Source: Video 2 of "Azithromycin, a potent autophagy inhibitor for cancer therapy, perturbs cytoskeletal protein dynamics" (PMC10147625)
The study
Azithromycin was already reported to inhibit autophagy in cancer cells. The authors look for the proteins it acts on, and study cytoskeletal proteins, lysosomes and autophagy in cultured human cells.

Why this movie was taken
To look at the keratin network in living cells under the drug. A549 human lung cancer cells stably express GFP-tagged keratin-18 (KRT18), an intermediate filament protein; the signal, shown in white on black, reports where keratin-18 is. Cells were treated with 50 µM azithromycin, and confocal imaging began 12 h after treatment, one image every 5 min for 12 h. Four different fields of view are shown one after another, so the cells change at each switch. The printed clock reads 0.000 h in the first frame and 11.920 h in the last; it presumably restarts with each field and counts from the start of imaging, not from drug addition. A separate movie shows the DMSO control. No scale bar is visible in the frames seen.

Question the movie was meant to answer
How is the keratin-18 network arranged, and how does it behave over time, in cells treated with azithromycin?

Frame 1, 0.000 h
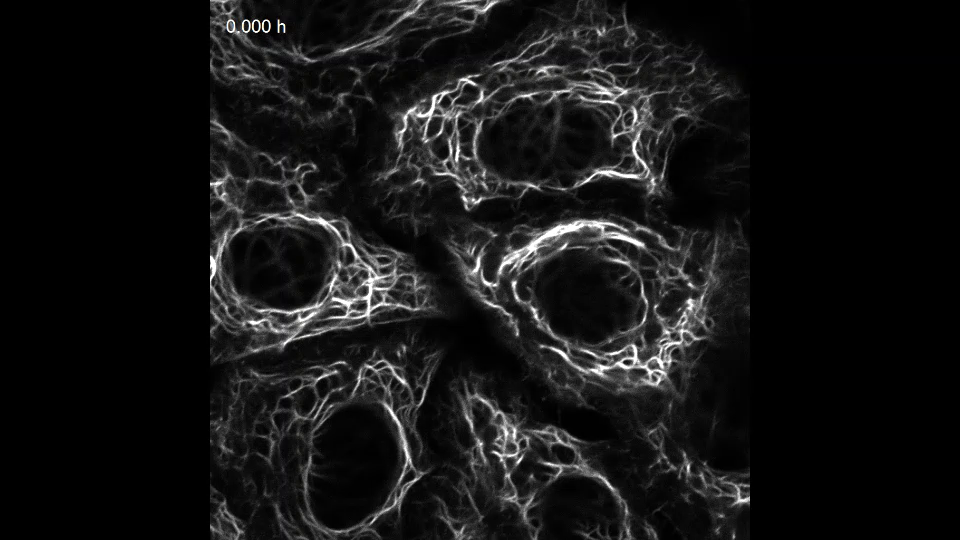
A549 cells are epithelial cells whose keratin-18 pairs with a type II keratin, chiefly keratin-8, to build intermediate filaments: tough, flexible cables that hold the nucleus in place, spread mechanical load and, where desmosomes form, link to neighbouring cells. In other cultured epithelial cells, keratin assembles mostly near the cell edge, moves inward with help from actin, bundles, and then either anchors at the nucleus or disassembles to supply new growth, so the network is renewed without losing its shape [PMC4805305]. Azithromycin is a weak base known to accumulate in lysosomes; the experiment asks how this scaffold is arranged and moves while the drug is present.

After about 12 h of drug, these cells still hold extended, connected filaments rather than having collapsed into aggregates. Thick bundles encircle the nuclei, which exclude KRT18, and faint strands across some of them are probably filaments passing just above or below. Outward, the cage opens into a finer, branching mesh that thins toward the cell margins. Some meshes beside the nuclei form rounded loops, perhaps bent around swollen lysosomes or other vacuoles, but no organelle is labelled. The heavy perinuclear bundling is probably ordinary A549 architecture, because cells in the study's DMSO movie ring their nuclei just as thickly.

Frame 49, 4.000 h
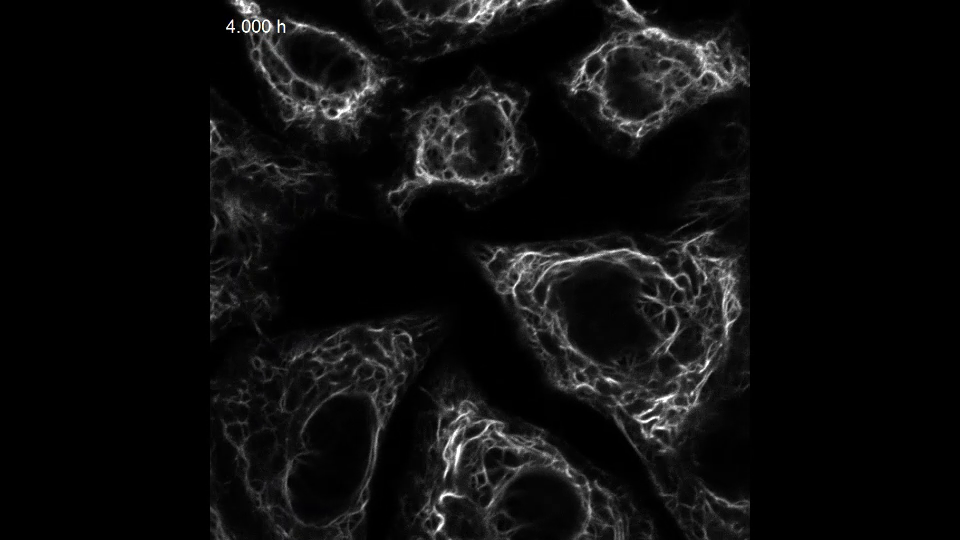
Two cells take their keratin scaffold apart, divide and rebuild it, so 50 µM azithromycin blocks neither mitosis nor filament reassembly here. The upper cell rounds up by 0.67 h, with its cage reduced to weak, diffuse KRT18 and a few fragments. It is still one cell at 0.83 h, yet by 1.0 h two daughters already hold filament meshes, which open into nuclear cages as they respread by 4 h. The upper-left cell follows: its filaments thin at 2 h, KRT18 sits in bright dots at 2.67 h that become short filaments within about 10 minutes, and two smaller caged cells, probably its daughters, are there by 3.33 h. In other epithelial cells, keratin also disassembles within minutes on entering division and reassembles as division ends [PMC4805305], a switch attributed to keratin phosphorylation. A cell in the study's DMSO movie also carries such dots, so they are probably mitotic, not drug-induced aggregates.

The left cell loses its cage differently, without rounding or dots: from about 3.2 h its pointed tip thins and draws back, and by 4 h only fine strands remain, beside the edge of view. It has probably retracted after losing adhesion there. Non-dividing neighbours keep their cages while bundles bend and shift. Rounded gaps in the daughters' meshes again suggest unlabelled vacuoles.

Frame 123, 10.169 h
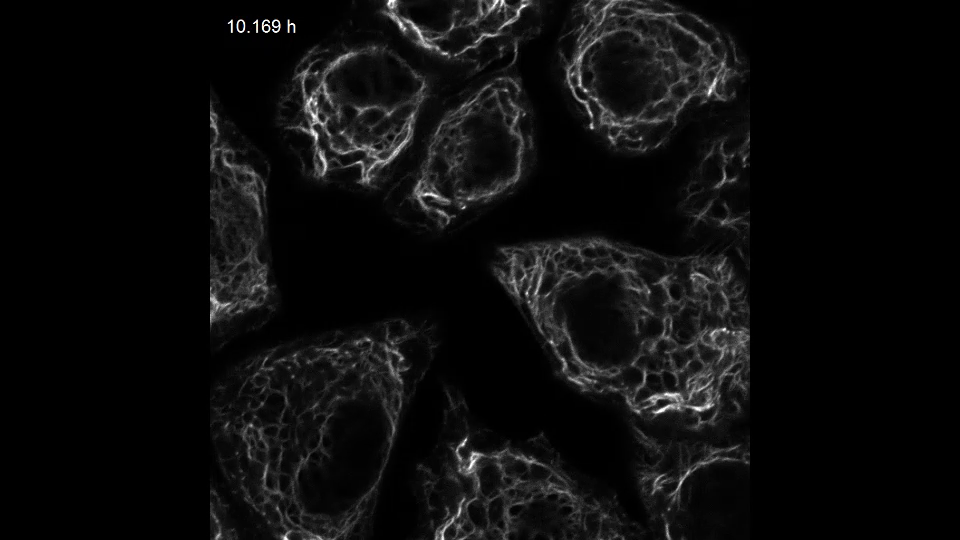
The keratin scaffold keeps remodelling without collapsing, even about 22 h into drug treatment. In the large right-hand cell, thick perinuclear bundles give way from about 7 h to a honeycomb of rounded meshes beside the nucleus, while short, kinked bundles gather at the lower margin. The bottom cell changes similarly. Filaments may be bending around swollen lysosomes, since azithromycin is known to accumulate in them, but a focal shift or normal bundle turnover could contribute, and no organelle is labelled.

Disassembly also remains reversible: a cell at the lower-right edge holds KRT18 in scattered dots at 7.09 h, in short filaments by 7.6 h and in a spreading mesh by 8.1 h. This resembles the earlier mitotic cycle, though its division is out of view.

The upper-left cell moves alongside its smaller neighbour by about 6 h, carrying its cage with it; bundles later kink at its lower margin, probably under actomyosin tension. The cell that had retracted to the left edge regains a dense mesh there, so its scaffold survived the retraction.

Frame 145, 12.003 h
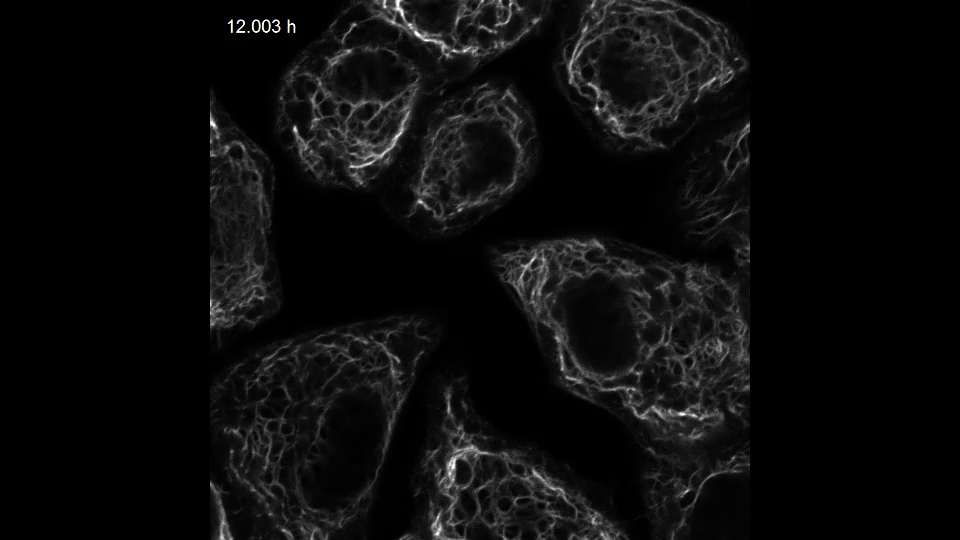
The cells keep remodelling keratin locally while holding the nuclear cages together, now about 24 h into treatment. In the upper-left cell, the kinked marginal bundles loosen by about 11.1 h, and a smooth, thick arc forms beside its smaller neighbour and persists. Strands then spread toward the cell above. This probably reflects bundles being released in one place and gathered under tension in another, so the earlier kinking was not a step toward collapse. The large right-hand cell similarly thins its lower marginal clump into a wavy band by about 11 h.

Its honeycomb persists, and one round gap just below the nucleus stays recognisable from about 10.5 to 11.4 h. That persistence favours filaments bending around a real body, perhaps a swollen lysosome, over a chance gap in the mesh. The bottom cell's pointed margin draws back, then re-extends, with clear rings behind it by 12 h; vertical movement through the focal plane may contribute. Rounded meshes also occur in the study's DMSO cells, so these loops need not be caused by azithromycin; a lysosome marker would show what they surround.

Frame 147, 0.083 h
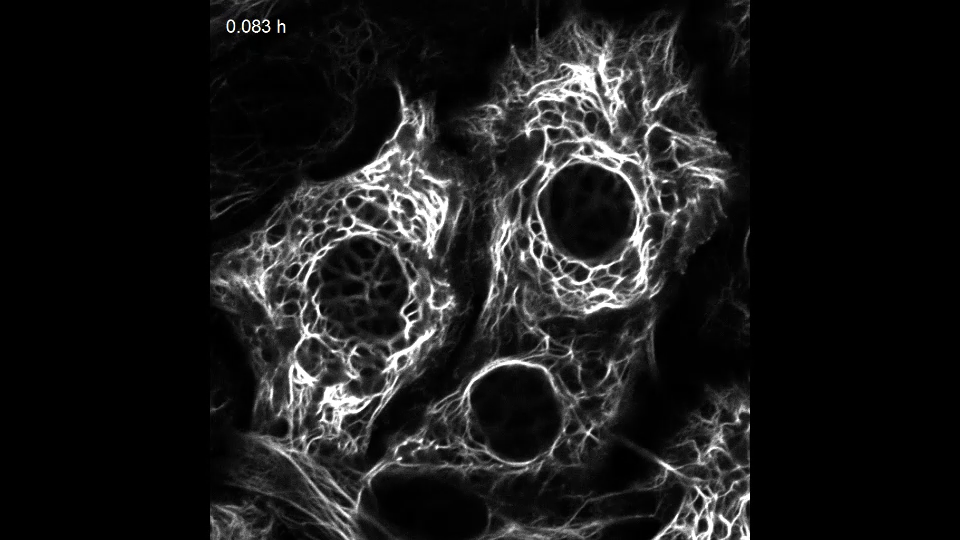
These are different cells, so the change from the previous view is not a response over time. With the clock restarted, they have again had about 12 h of drug. They hold strong, continuous keratin cages: thick KRT18 bundles ring the rounded nuclei, and a branching mesh crosses the left cell's nucleus, probably just above or below it, so the cage likely encloses the nucleus in three dimensions. Outward, the upper-right cell's cables fan into a fine fringe of filaments, while parallel bundles run along its side facing the left cell, probably aligned by tension.

Rounded meshes already surround the nuclei here, so a honeycomb does not need the later hours in which it emerged in the first field. The left cell also holds a dense tangle below its nucleus. Neighbours differ greatly in KRT18 signal, probably through reporter expression or focal depth. Over five minutes the cages stay put, while the left cell's upper strands shift slightly, too briefly to establish a direction.

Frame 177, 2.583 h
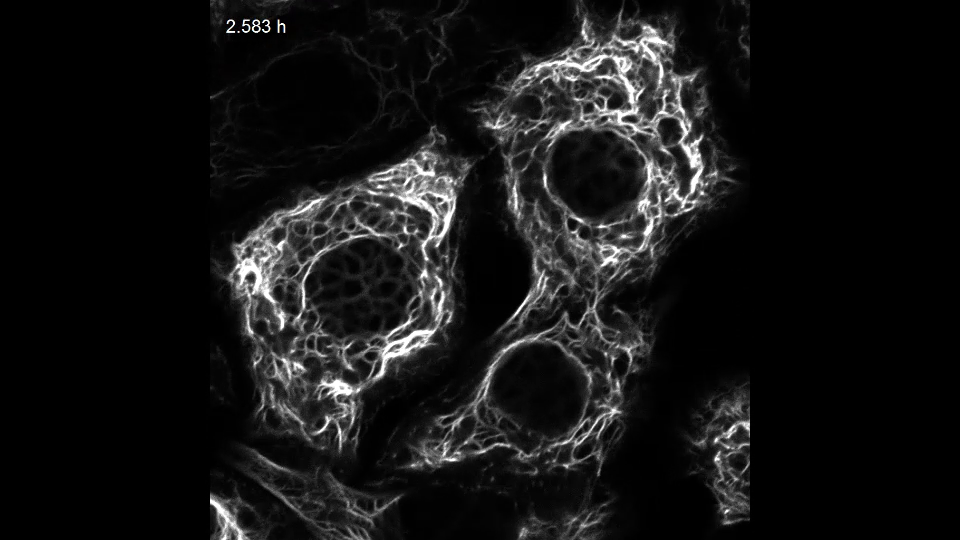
The cells draw their outer keratin inward and bundle it, while the nuclear cages stay closed. In the upper-right cell, the fine fringe gives way to thick, arched KRT18 cables along the margin by 2.6 h, and kinked bundles collect on its outer side. The left cell's pointed edges shorten as a bright knot gathers at its outer margin and a thick band builds along its lower side. This fits actomyosin-driven inward flow with lateral bundling of existing filaments, though new assembly cannot be excluded.

The upper-right cell's heavy basket below the nucleus thins after about 2 h, perhaps partly through vertical movement, so bundling is local rather than global. Its strands now converge toward the cell below, possibly along a desmosomal contact; meanwhile the thin strand between that cell and its lower-right neighbour disappears as the neighbour withdraws.

One round gap beside the upper-right nucleus persists from 0.5 h onward, again favouring filaments bent around an unlabelled body. The mesh across the left nucleus also lasts, supporting a three-dimensional cage.

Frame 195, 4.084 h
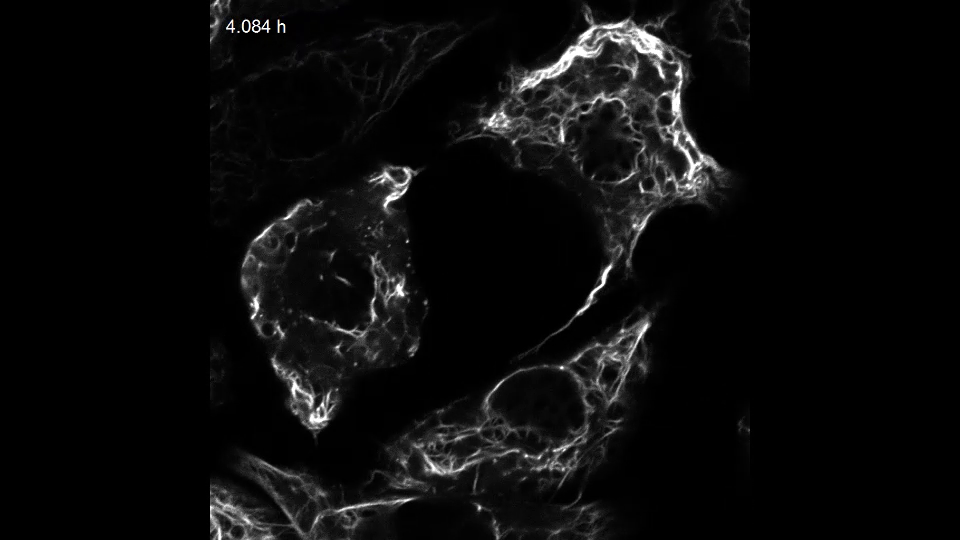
The left cell dismantles most of its keratin scaffold within 15 minutes, probably as it enters mitosis. It contracts slowly first, drawing its margins in; by 3.83 h the smooth perinuclear arc has broken into short strands and the upper mesh has thinned. By 4.08 h the cage is nearly gone, leaving weak diffuse KRT18, small dots and bundles at the margins and pointed tips. Loss of the cage along with a diffuse pool suggests filament solubilisation, as in the earlier divisions, although rounding out of focus may contribute. Apoptotic keratin breakdown remains possible until daughters appear, but no blebbing is visible.

The upper-right cell packs its outer filaments into a thick marginal arc, consistent with contraction. Its contact with the cell below parts by about 3.6 h, leaving a taut KRT18-filled tail on the other side. By 4.08 h its nuclear ring turns scalloped, perhaps pressed by vacuoles or starting to disassemble. The lower cell keeps its cage, so the breakdown is cell-specific.

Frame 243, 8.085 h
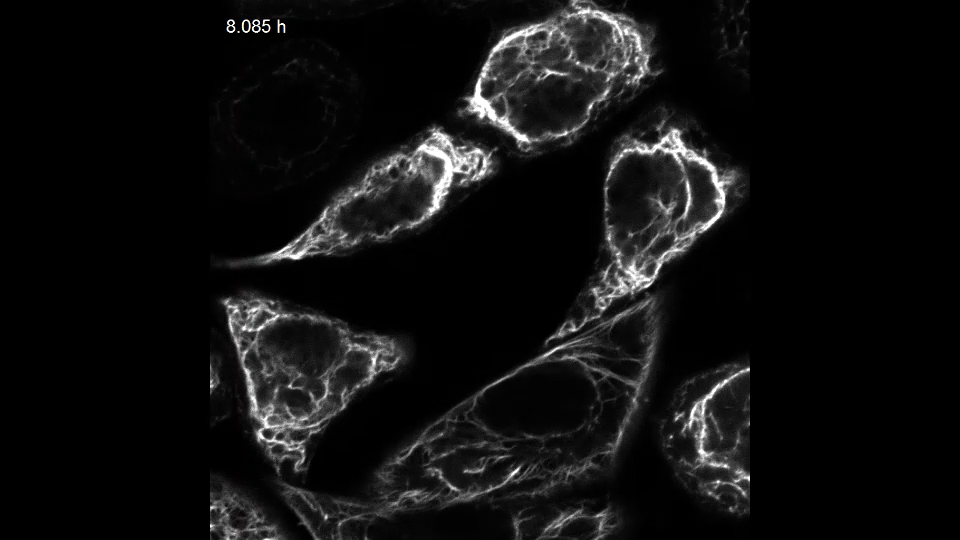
Both cells complete mitosis and rebuild their keratin scaffolds, which argues against apoptosis in the left cell. By 4.75 h its KRT18 is in dots shared between two forming daughters, which hold filaments by 4.92 h. The upper-right cell, then rounded with dots and a few leftover marginal bundles, is itself pinching in two at 5.08 h, and its daughters hold filaments throughout by 5.33 h. Its scalloped ring at 4.08 h was therefore probably early disassembly. In each cell, dots give way to filaments within about 10–15 minutes of cleavage. Mitotic keratin phosphorylation and its reversal probably drive this, and the drug does not prevent it.

Maturation is slower: over the next 2.7 h the meshes open into nuclear cages as the daughters respread. The left cell's upper daughter elongates, drawing filaments into a tapered tail, and nears an upper-right daughter around 6.75 h before a gap reopens. An arc divides the other upper-right daughter's cage, marking either a nuclear fold or a neighbouring vacuole.

The undivided lower cell spreads, tensing a bundle along one edge and fanning filaments toward its straightened margin. The faint upper-left cell rounds, and by 8.1 h its cage is in short strands and specks, probably as it too enters mitosis.

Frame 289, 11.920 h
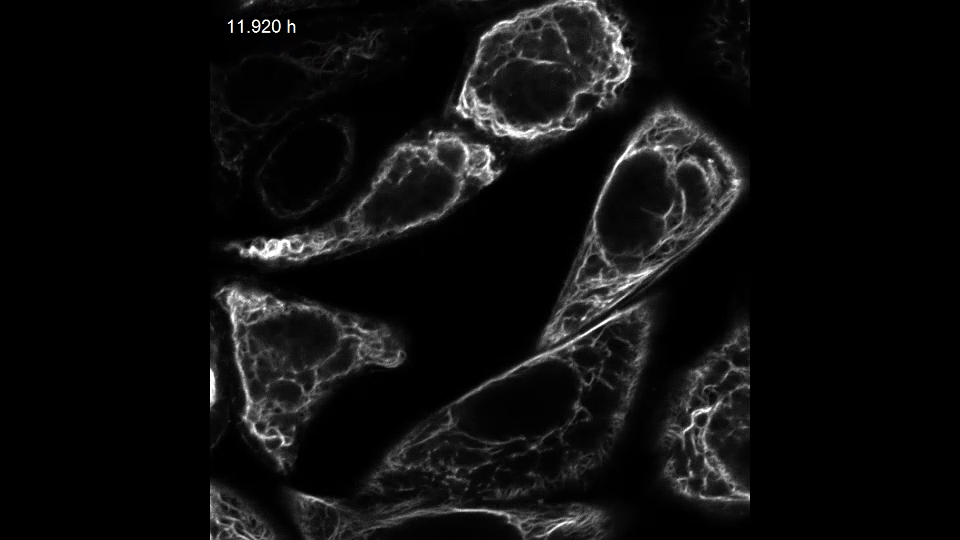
The daughters finish rebuilding their keratin and then adapt it to their changing shapes, about 24 h into treatment. The elongated daughter pulls in its tail: the smooth KRT18 bundle there folds from about 9.3 h and packs into tight coils by 11.9 h. This suggests that actomyosin shortens the tail faster than keratin can disassemble, so the flexible filaments buckle. At its other end, rounded loops become distinct by 10.7 h and persist, again compatible with vacuoles.

The right daughter does the opposite. It spreads, and its tangled filaments straighten along taut edges. Its two-part cage lasts, which fits a lobed nucleus or a stable vacuole better than a passing fold.

The faint cell at upper left completes the third division in this field: it is constricting at 8.42 h, separates into two by 8.50 h with keratin already in short filaments, and both daughters hold nuclear cages by about 10 h. The undivided lower cell loses its fan of filaments by about 9.3 h, leaving short strands while its upper edge bundle thickens. Released tension, turnover or a focal shift could explain this; mitotic entry is not evident.

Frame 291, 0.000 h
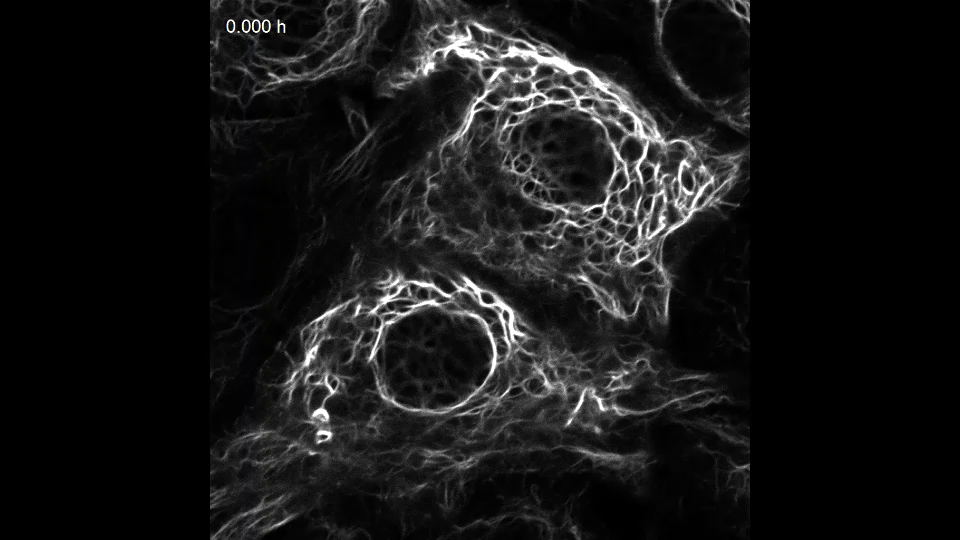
These are new cells, again after about 12 h of drug; the previous ones barely changed in their last five minutes. The upper cell shows the clearest honeycomb so far: KRT18 bundles fuse into closed, rounded meshes of varied size around much of its nucleus. Rounded gaps beside nuclei now recur in three fields, so they are a common arrangement under the drug. Closely packed round bodies, perhaps swollen lysosomes, could mould bundles this way, but cross-linking of a branching network could too.

That cell's keratin is also asymmetric, with thick cables along its curved outer margin and a fine mesh on the side facing the lower cell. The thick side is probably contracted and bundled, the fine side more spread or newly assembled. The lower cell encloses its nucleus in a smooth ring, and faint mesh across both nuclei again supports a three-dimensional cage. Two small bright loops at the lower cell's outer side are probably curled bundles rather than mitotic dots, since its cage is intact.

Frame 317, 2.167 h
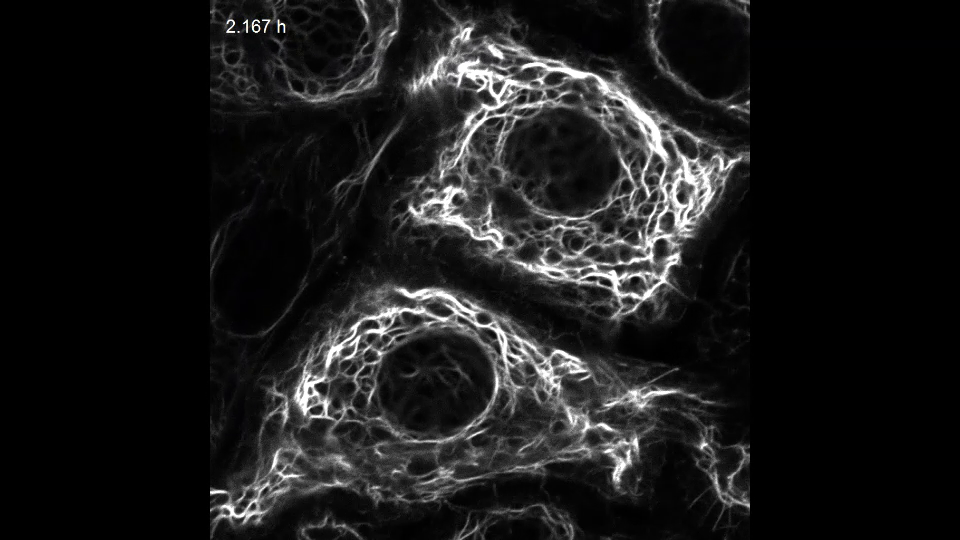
The upper cell quickly contracts its spread side, then slowly reworks the keratin gathered there. Within 20 minutes the fine mesh facing the lower cell condenses toward a drawn-in margin, and by 0.75 h it forms a nearly continuous KRT18 cable. This is too local and directional for a focal shift alone, and it supports the earlier idea that contraction converts fine mesh into thick bundles. From about 1.4 h the cable splits and kinks, probably as tension falls, while rounded meshes extend to the margin.

The lower cell clumps filaments at its far side by 0.75 h, then opens some into loops; honeycomb becomes clearer beside its nucleus by 2.17 h. Its two bright loops disappear while the cage stays intact, arguing against mitotic disassembly. One round gap in its upper bundle persists throughout, favouring an enclosed body, though stable cross-links could also hold it. Short filaments sharpen across its nucleus from 1.4 h, perhaps through vertical movement.

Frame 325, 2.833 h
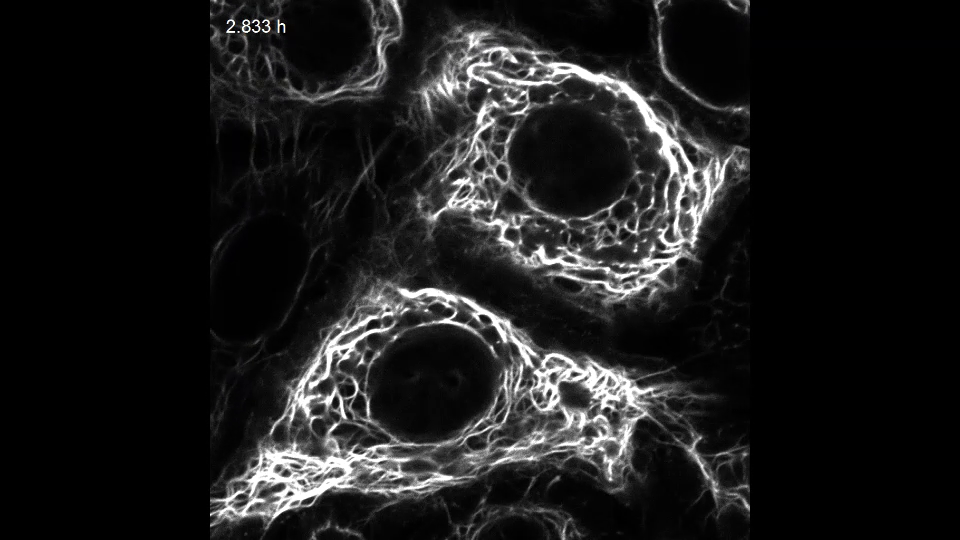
The nuclear cages hold, but a plane change probably explains much of the apparent reorganisation after 2.5 h. Mesh across the upper, lower and upper-left nuclei fades almost together as their discs widen and faint strands sharpen in dim neighbours, so the plane has probably moved toward the middle of the nuclei. This supports the earlier inference that those filaments arch above or below the nuclei, completing a three-dimensional cage.

The upper cell's margin becomes rounder and more bundled in the same few frames, so this is at least partly a different slice of a sloping cell rather than clear contraction. Between that margin and the nucleus, the honeycomb opens into gaps with short KRT18 pieces and dots from about 2.6 h. Because they appear as the nuclear discs widen, they are probably steep filaments cut across by the new plane; early disassembly is less likely, since the cage stays intact.

The lower cell shows thick, curled bundles around a rounded gap at its outer end, and dense cables at its far tail. The gap was already forming by 2.4 h, so it probably reflects a real body, perhaps a vacuole, although the sudden density may be partly focal.

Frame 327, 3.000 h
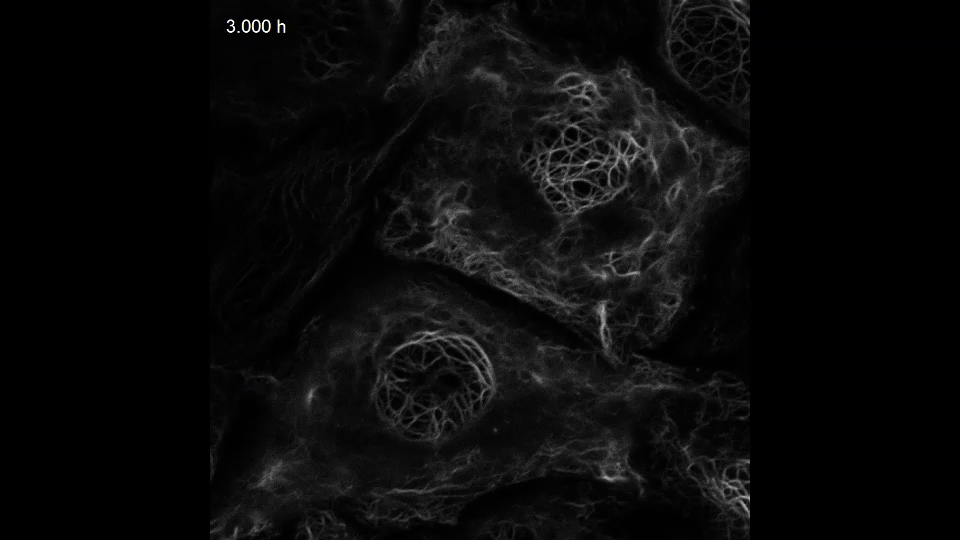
The keratin scaffold has almost certainly not dissolved: the focal plane has jumped to another level, because every cell loses its thick KRT18 bundles within five minutes and the same strands then sharpen together. The new level shows one face of each nuclear cage. A closed polygonal mesh spans the upper and upper-right nuclei, while curved filaments converge over the lower one, strongly supporting a three-dimensional basket. Such a net would spread load across the nuclear surface.

The cells now fill wider outlines, with fine filaments reaching a narrow cleft between neighbours, so this is probably the basal side and the heavy bundles lie higher. The upper cell's intact mesh argues against mitotic disassembly, and its still-spread base shows that the rounder margin seen just before belonged to a higher slice.

Rounded meshes also occur against the nucleus, where no vacuole need shape them, so branching or cross-linking could explain some of the honeycomb.

